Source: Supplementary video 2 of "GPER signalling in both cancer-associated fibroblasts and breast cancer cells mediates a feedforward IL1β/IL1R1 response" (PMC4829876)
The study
The authors treat CAFs from breast tumours and human breast cancer cell lines with 17β-estradiol (E2) or G-1, an agonist of the G protein estrogen receptor (GPER), and study the inflammatory signal IL1β, its receptor IL1R1, and the behaviour of the cancer cells.

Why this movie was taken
It is one of a pair of live recordings of MCF-7 breast cancer cells, treated for 8 h with 10 nM E2 and then kept in medium conditioned by CAFs. The CAFs had been given vehicle in one movie and 10 nM E2 in the other; from the listing order this is probably the E2 one, but no label confirms it. Single grey panel that looks like transmitted light; no fluorescent marker is mentioned. Images every 10 min for 8 h in the conditioned medium (37 °C, 5% CO2), stated playback 10 frames per second; the file repeats many frames. No clock or scale bar is visible in the frames supplied. The red ellipse is an added mark that the paper does not explain.

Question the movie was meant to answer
What do the shape, position and mutual contacts of the cells do over time in this conditioned medium?

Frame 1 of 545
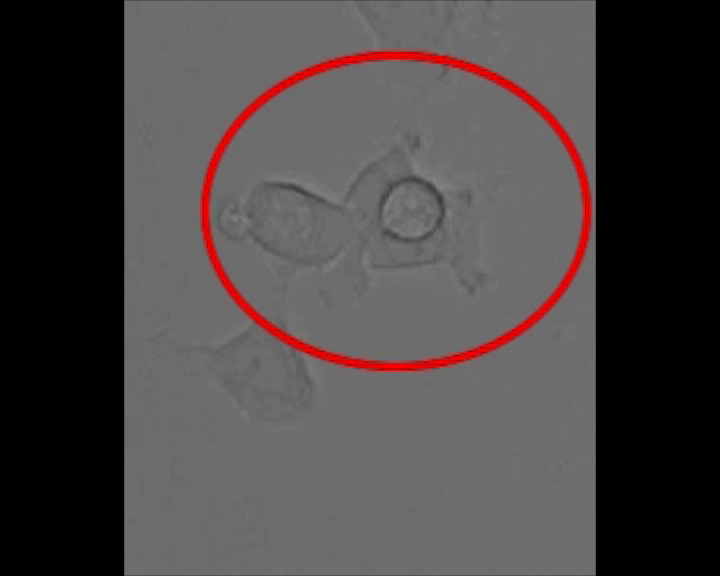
These are MCF-7 cells, a luminal breast cancer line that keeps much of its epithelial character: in other work they hold together through E-cadherin junctions, grow as compact islands and migrate little on their own. To move, such a cell must push out actin-driven protrusions, grip the substrate through integrins, and contract its rear while loosening or dragging its neighbours. Here E2-primed cells sit in CAF-conditioned medium, and the study's idea is that fibroblast-derived IL1β could act on IL1R1 on the cancer cells, a paracrine loop the field describes for breast CAFs and cancer cells (PMC7418191). The movie can show the resulting behaviour, but not the signal itself.

At the start the cells are sparse, with much open substrate to move into. The marked group forms a small, loose cluster: an oval, moderately spread cell narrows toward a flat, angular neighbour and appears to touch it, though junctions cannot be seen. The flat cell also spreads a faint lobe beneath that meeting point and ends elsewhere in pointed corners, which suggests adhesion under tension. A sharply bounded sphere lies over, against or within it, probably a cell rounded for mitosis or one poorly attached; later frames should decide. A small round body at the oval cell's free end could be a bleb or a dying fragment. The flat cell below extends a tapering process away from the group and a hair-thin strand up to the underside of the oval cell. The strand could be a fine protrusion or a retraction fibre left from an earlier contact; one frame cannot say.

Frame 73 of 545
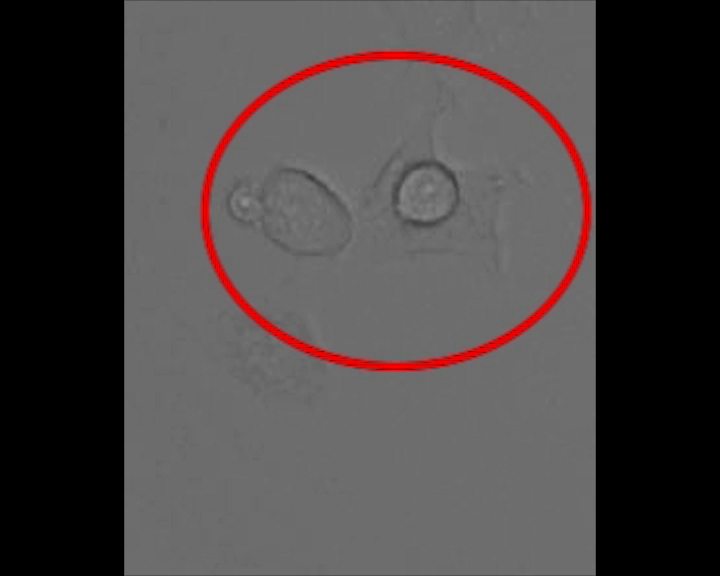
Over eleven new recordings (about 2 h if they are 10 min apart, nearer 1 h if the whole file spans only the stated 8 h), the oval cell draws in the tapered end that met its flat neighbour and becomes a smooth ovoid. Their contact is unstable: the cells look apart, nearly touch again, then end with a visible gap, and the flat cell's faint lobe beneath the meeting point withdraws early. Cortical actomyosin contraction with weak adhesion between them would explain this, though softening focus could hide a thin remaining bridge.

The flat cell meanwhile extends a narrow process toward the cell beyond the ellipse. The process persists while its tip changes shape, probably through actin-driven probing and adhesion turnover. The hair-thin strand from the lower cell to the oval cell's underside stays clear for the first half of the interval, then fades, with faint traces returning. The lower cell's opposite process fades too as the cell blurs, so retraction is uncertain for both. Most cells shift the same way, which points to field drift rather than directed migration.

The sphere stays round and undivided, so mitosis and poor attachment both remain possible. The small body stays on the oval cell far longer than ordinary blebs, which usually retract within minutes, favouring an attached fragment or small rounded cell.

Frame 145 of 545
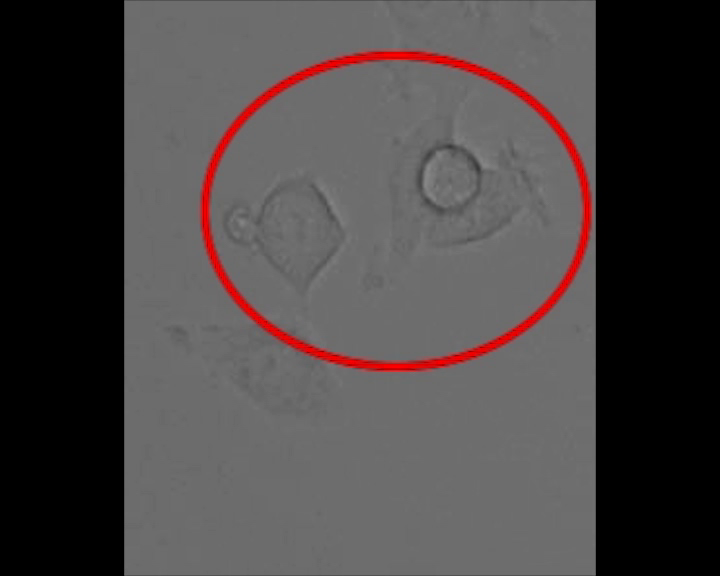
The oval cell turns from a smooth ovoid into an angular cell, so it is re-anchoring to the substrate instead of continuing to round up. In the first new recording a thin process appears on its underside, where the fine strand from the lower cell had attached, and in the next recording the strand is drawn out below it and ends in a dark bead. The oval cell probably builds its anchor along this old track. This side then becomes a lasting corner, and more corners follow until the cell is diamond-shaped. Straight edges between corners suggest actomyosin tension between a few adhesions.

The flat cell, meanwhile, opens a ragged, ruffling front on the side away from the oval cell, and the two then move apart by about half a sphere diameter, a relative change that field drift cannot explain. Protrusion and grip at that front would pull the flat cell outward, though the force is inferred. Late on, the flat cell's lower edge becomes curved and a thin arm with a knobbed tip appears beside it, either a new protrusion or a retraction tail. The lower cell again shows a pointed process, so its earlier loss may have been partly blur. A large granular body appears beside it in one recording only, probably a floating one.

The sphere stays undivided after 2 to 4 h, depending on the recording interval, and travels with the flat cell, making ordinary mitosis less likely and an attached rounded cell more likely.

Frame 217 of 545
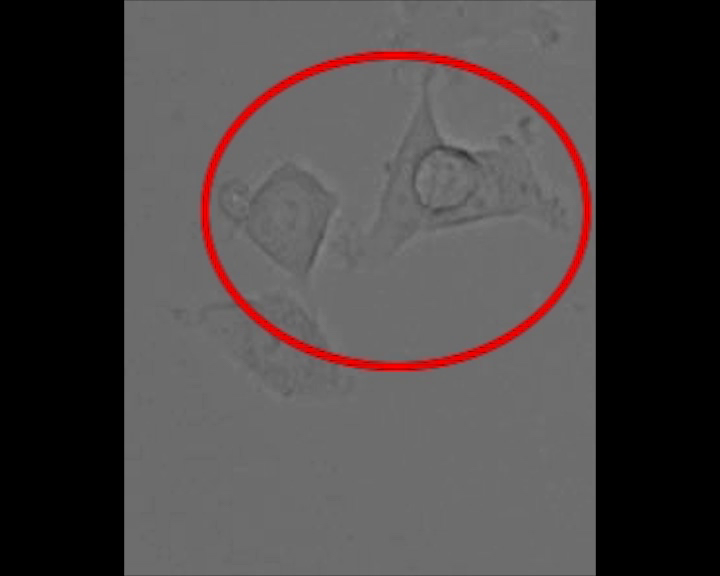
The flat cell is rebuilding its contact zone with the oval cell by protrusion: the two cell bodies stay about as far apart, while its arm crosses much of the gap. Over the first four or five recordings the knobbed arm broadens and turns toward the oval cell, then its tip opens into a ragged, changing fan that nearly reaches the neighbour before fading at the end. This favours an actin-driven protrusion over the retraction tail considered earlier. Touch is possible, but a junction is not resolved.

The flat cell also sharpens its upper process and spreads a frayed edge on the opposite side. The concave margins between these arms suggest contractile tension among separate adhesions, with competing fronts that could limit net travel.

The oval cell stays anchored at its lower corner and reshapes the side facing the fan, while its gap to the lower cell narrows. The sphere remains undivided after 3 to 6 h, depending on the recording interval; its weaker rim could mean slight flattening or a focus change.

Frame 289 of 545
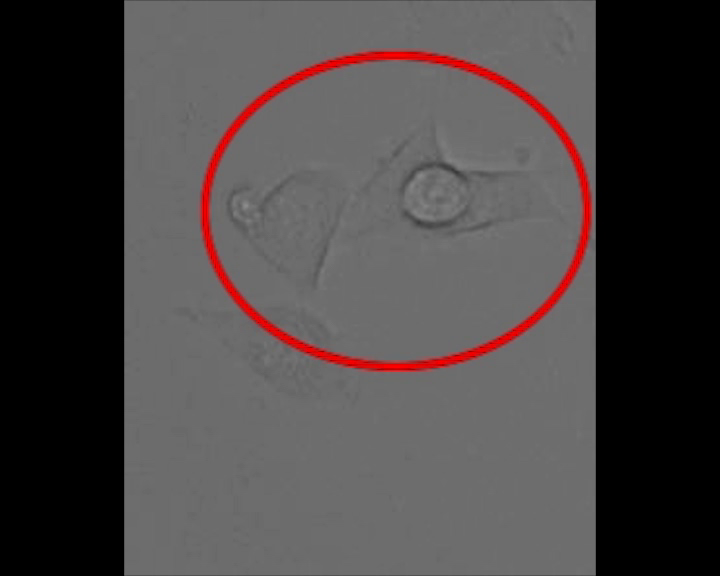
The flat cell turns its probing into a lasting contact with the oval cell. Its ragged fan reaches the oval cell's facing corner within two recordings, holds it by a narrow bridge for several more, then fills in as a broad, thin sheet. For roughly the last third of the interval the two margins meet along a shared line that persists to the end. This fits actin-driven spreading followed by adhesion, probably through E-cadherin, though overlap without a mature junction would look similar.

As the contact widens, the flat cell shortens its upper process and pulls away from the cell beyond the ellipse, while its sphere draws about a third of its own diameter closer to the oval cell. Losing one anchor as another strengthens probably lets contraction pull the body that way. The oval cell rounds its upper margin but keeps its lower corner.

The sphere remains undivided at 4 to 8 h, depending on the recording interval, and its rim is sharp again, so the earlier weakening was probably focus, not flattening. For a few recordings, while the oval cell's nucleus is in focus, a smaller rounded outline with a dark centre shows in the flat cell beside the sphere. If that is the flat cell's own nucleus, the sphere is a separate cell on or inside it; a vacuole could look similar. Another round cell appears briefly nearby and is gone by the end, probably a floating one passing through.

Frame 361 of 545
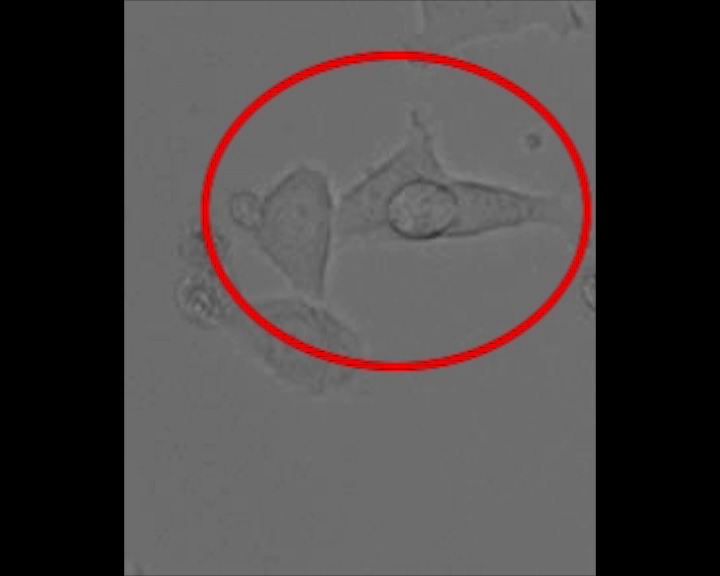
The flat cell keeps its attachment to the oval cell but pulls in its spread edges, so the pair now looks more contracted than spreading. By mid-interval its broad sheet has narrowed to a wedge with a distinct lower margin, and its opposite arm tapers from a wide, frayed front to a point. Its sphere moves closer to the oval cell again, by about a quarter of a sphere diameter. Actomyosin contraction with reduced lamellipodial spreading would explain this, although sharper focus exaggerates the edges. A thin bright line now separates the two cells, so the contact may be narrow or partly open, and a mature junction remains unproven. The upper process shortens, then re-extends as a thin, crooked filament, so this side is still probing.

The oval cell becomes more triangular. Its lower corner reaches or nearly reaches the lower cell, which loses its long process and becomes more compact, so the three cells now form a loose chain.

The sphere becomes slightly oval, about a tenth longer along the line of the arm, but stays undivided at 5 to 10 h, depending on the recording interval. It is probably being squeezed by the flat cell as that cell narrows, or is flattening early. Granular round cells appear beside the lower cell at the end, probably drifting in.

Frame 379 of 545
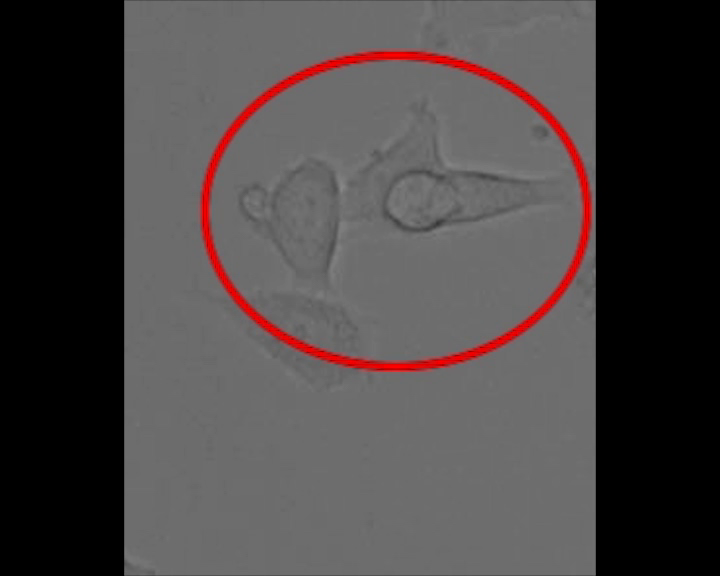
Over three recordings the flat cell shifts from pulling in to limited re-spreading, while its contact with the oval cell holds. The sharp lower margin of its wedge fades into a broader thin sheet facing that cell, and its crooked upper filament thickens at the base and ends in a small ragged tip. Renewed actin-driven spreading over retained adhesions would explain both, although changing focus exaggerates the loss of the margin. The bright boundary remains, so the junction is still unproven.

The oval cell rounds its body and narrows its lower corner into a blunt neck that still reaches, or nearly reaches, the lower cell. Cortical contraction against a retained anchor probably produces this teardrop shape.

The sphere's rim weakens on the side toward the long arm, and its outline now runs into the arm's edges. It may therefore be the thick body of this cell, or of a second cell overlying the sheet, rather than a merely attached rounded cell. The granular cells beside the lower cell are gone early on, supporting drift.

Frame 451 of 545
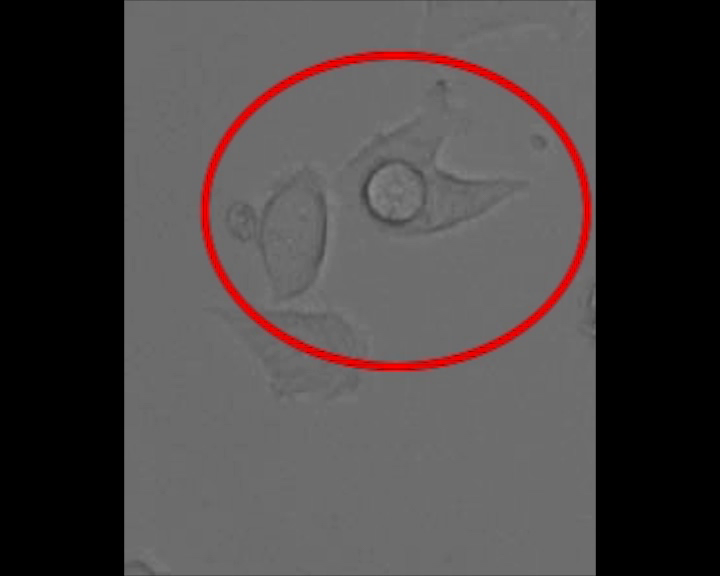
The flat cell gives up most of its broad contact with the oval cell even as its body keeps moving toward that cell. Over the first half of the interval the sheet between them fades, and it then narrows to a pointed corner near the oval cell's upper shoulder, with a gap visible below it by the end. Either the lamella retracted or weak adhesion failed under tension, which argues against a mature E-cadherin junction, though a very thin sheet could go unseen. The bodies do not part: the sphere ends about a third of its diameter closer to the oval cell, mostly in the last few recordings, as the long arm on the far side shortens quickly. Release of the arm's distal adhesions under contraction would let the body advance. The upper process keeps its ragged tip.

The oval cell first holds its lower neck, then rounds into a lens shape late on, leaving fine strands toward the lower cell that resemble retraction fibres. Its lower end then blunts and nears that neighbour again. The lower cell regains a pointed process and a ragged edge.

The sphere rounds up again, with the flat cell's margin running beneath it. This weakens the last note's thick-body reading and favours a rounded cell lying on or enclosed by the flat cell, still undivided at 7 to 12 h, depending on the recording interval.

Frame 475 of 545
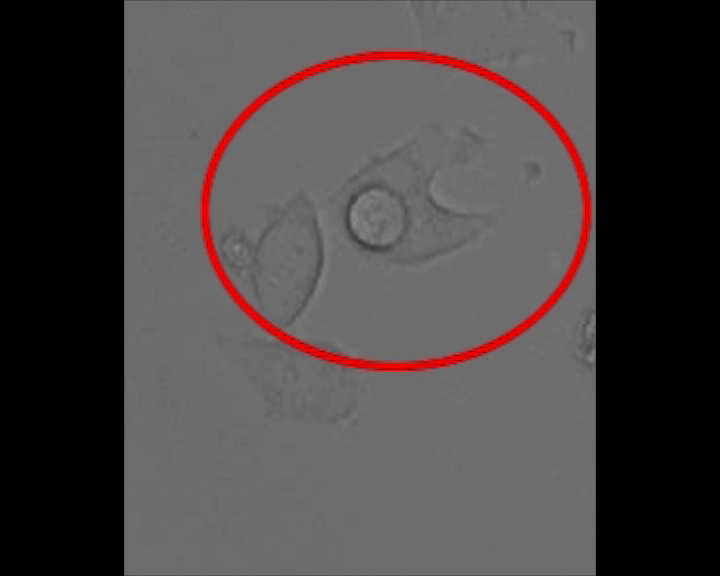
The flat cell continues to move its body toward the oval cell while its opposite side loses reach, so the loss of the broad contact last time was not a departure. Over four recordings, after discounting the drift all the cells share, its body and sphere come closer to the oval cell by about a fifth of a sphere diameter. Its pointed corner now almost meets that cell's upper tip, though no shared margin is resolved. The long arm blunts and shortens a little more, while the upper process broadens into a ragged lobe that bends toward the arm's side. The edge between them becomes a smooth, deep arc, as expected of a contractile margin held between adhesions. Contraction with weakening grip at the far side would explain the body's shift, but that is inferred.

The oval cell sharpens both ends, its lower tip reaching or nearly reaching the lower cell. Fine lines converge where the small body sits, perhaps membrane folds or fibres under tension. The lower cell blurs, so the loss of its process is uncertain. The sphere remains undivided at 7 to 13 h, depending on the recording interval.

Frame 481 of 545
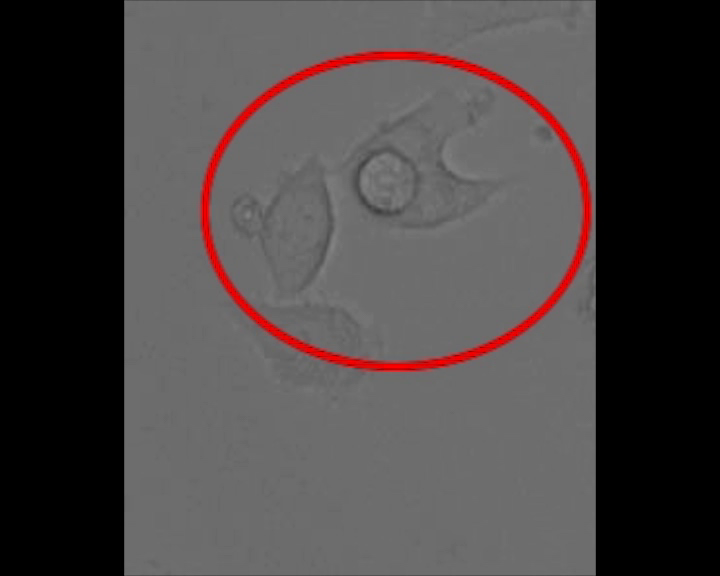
The three cells hold their arrangement and mainly remodel their edges over this interval, probably a single 10-minute recording step. All the cells, along with the small body and a speck on the substrate, shift together by much the same amount, so this is field movement, not migration. The flat cell stays about as far from the oval cell as before, its pointed corner still close to that cell's upper tip without a shared margin. The pull-back toward the neighbour has therefore paused, and its concave edge persists, consistent with steady tension between retained adhesions.

The flat cell's upper process exchanges its ragged tip for a small knob, perhaps a local retraction or bleb. The oval cell roughens its upper shoulder and blunts its lower tip beside the lower cell, suggesting minor protrusion and adhesion turnover; contact remains unresolved. Its fine converging lines largely fade, so they were probably transient folds, or are now out of focus. The lower cell shows a clearer convex margin, partly from focus. The sphere remains undivided.

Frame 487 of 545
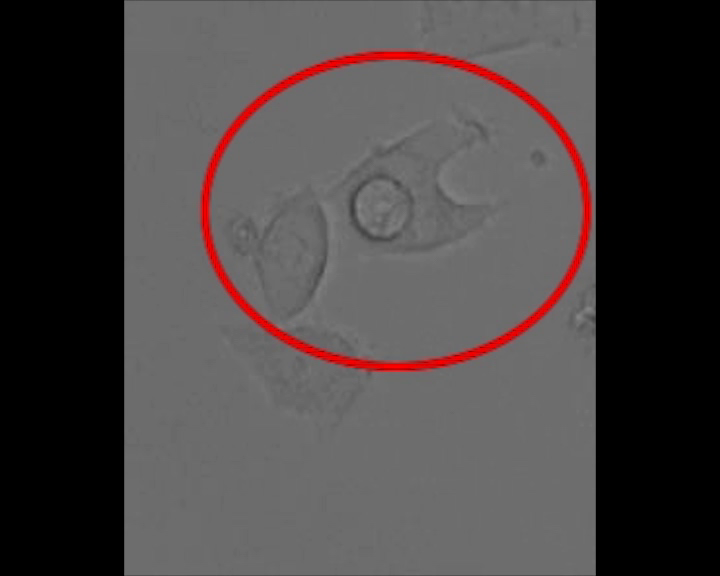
The flat cell renews its reach toward the oval cell by extending its edge, while its body stays put. All the cells and the speck on the substrate again shift together, so that shared movement is field drift. After discounting it, the sphere and deep concave edge hold their places, but the flat cell's pointed corner advances slightly and almost meets the oval cell's upper tip. Local actin-driven protrusion over existing adhesions would explain this, although touch or a junction is still not resolved.

The oval cell smooths its roughened upper shoulder and becomes a cleaner lens, probably through modest cortical contraction. Its lower tip stays beside the lower cell. The flat cell's upper process loses its knob and ends in a curved ridge, which suggests a transient bleb or a tip folding back. The long arm changes little. The lower cell appears more angular, with a faint pointed corner, but its contrast also changes. The sphere remains undivided.

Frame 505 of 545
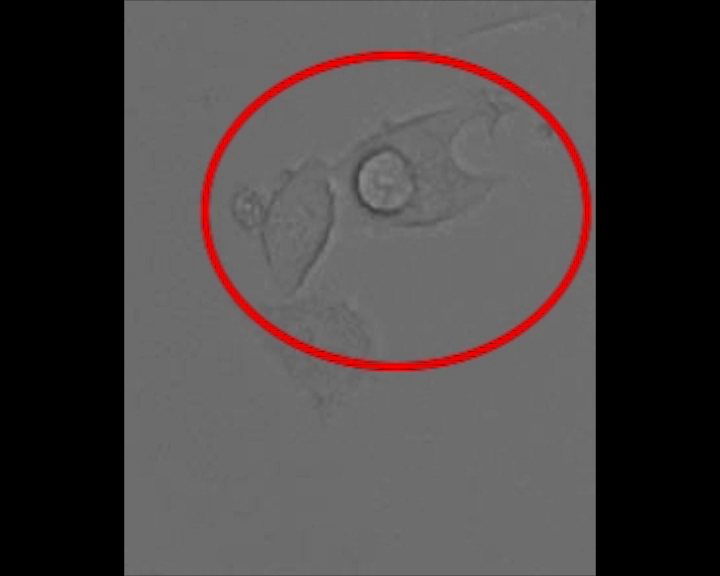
The flat cell keeps its body and its close approach to the oval cell while remodelling its far side. The shared field shift reverses back and forth and so is not migration. After discounting it, the upper process ends longer, its curved ridge replaced by a forked, ragged tip. The concave margin beside it also becomes slightly shallower, as if the sheet were spreading into the arc. Actin-driven protrusion there, with tension still holding the arc, would explain both, although the tip fades mid-interval with focus. The pointed corner stays beside the oval cell's upper end without a resolved junction.

The lower cell sends out a process on the side away from the oval cell, short and two-pronged at first, then narrower with a small knobbed end. It lasts through all three recordings, so this cell now has an active front toward open substrate, and its body tapers that way.

The oval cell straightens the side facing the gap and narrows its lower end toward the lower cell, a shape that persists and suggests tension on a retained anchor. Its upper shoulder looks rough, smooth, then rough again as focus shifts, so the last note's cortical-contraction reading of that smoothing is weakened. The lower cell's side corner fades, but blur leaves retraction uncertain. The sphere remains undivided at 7 to 14 h, depending on the recording interval.

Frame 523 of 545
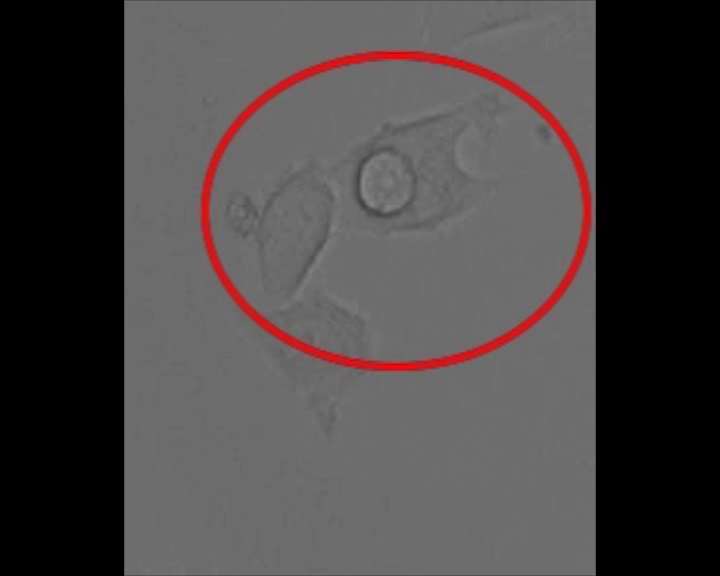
The lower cell stretches away from the oval cell while the two stay close, so this pair now remodels more than the flat cell does. Over three recordings, the lower cell's process lengthens early, and its far tip persists as a tapered point. Its opposite margin ends more angular, with a corner on the side facing open substrate. Protrusion and tension between separate adhesions would explain this, although focus exaggerates the sharper margin.

The oval cell's lower end changes from a narrow tip to a blunter foot against that neighbour, suggesting local spreading or a wider anchor; a junction is still unresolved. Its upper end and attached small body shift slightly away from the flat cell, whose body stays put relative to a nearby speck. The flat cell folds its forked upper tip into a compact ragged lobe, and its long arm becomes fainter, so the forked extension seen last time was short-lived. A granular body at the margin comes into view only when the field shifts, as in earlier recordings, so it is probably resting there and not floating past. The sphere remains undivided at 8 to 14 h, depending on the recording interval.

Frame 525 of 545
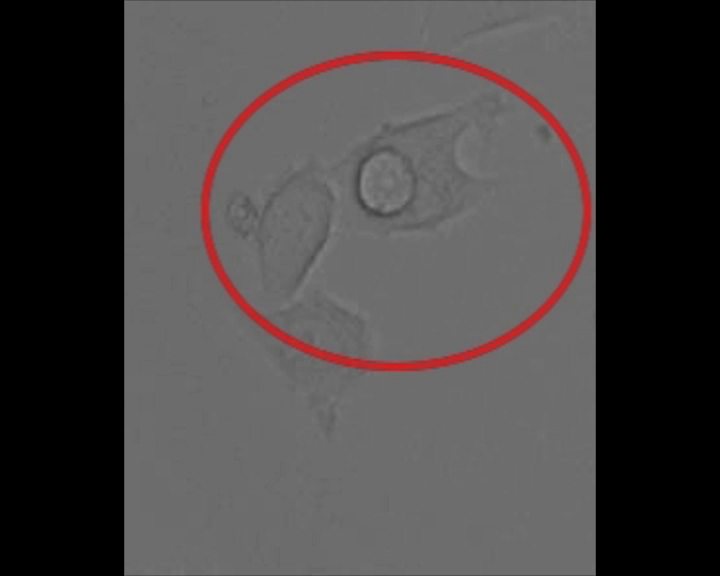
The three cells show no resolvable change here. The oval cell keeps its blunt foot against the lower cell, the lower cell keeps its tapered far process, and the flat cell keeps its concave margin, ragged upper lobe and undivided sphere. The flat cell's thin edge still reaches toward the oval cell's upper end, with no junction resolved.

These frames probably repeat a single 10-minute recording, since even the fine texture inside the cells and the small attached body look the same. The stillness therefore cannot be read as a pause in protrusion or contraction. It adds no new evidence about how stable the contacts are, and the loose chain described last time stands as it was.

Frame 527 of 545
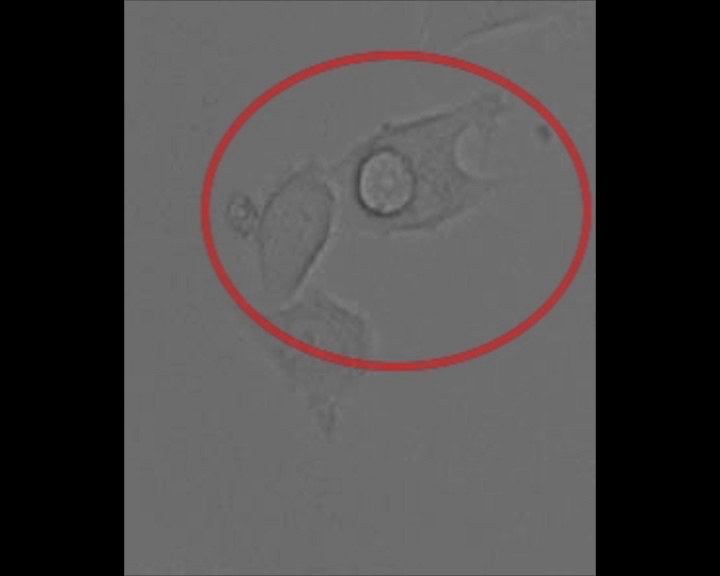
The three cells again show no resolvable change. The oval cell keeps its straight side toward the gap and its blunt foot against the lower cell, the lower cell keeps its tapered far process, and the flat cell keeps its concave margin, its ragged upper lobe and its thin edge reaching toward the oval cell. The sphere on the flat cell stays round and undivided. Cell texture and the small attached body also match, so these frames most likely still repeat the same 10-minute recording, and only the added ellipse fades.

The cells' stillness therefore says nothing about whether their actin-driven edges have paused or their adhesions have stabilised. The arrangement remains a loose chain: the oval cell lies close to both neighbours, but no junction with either is resolved.

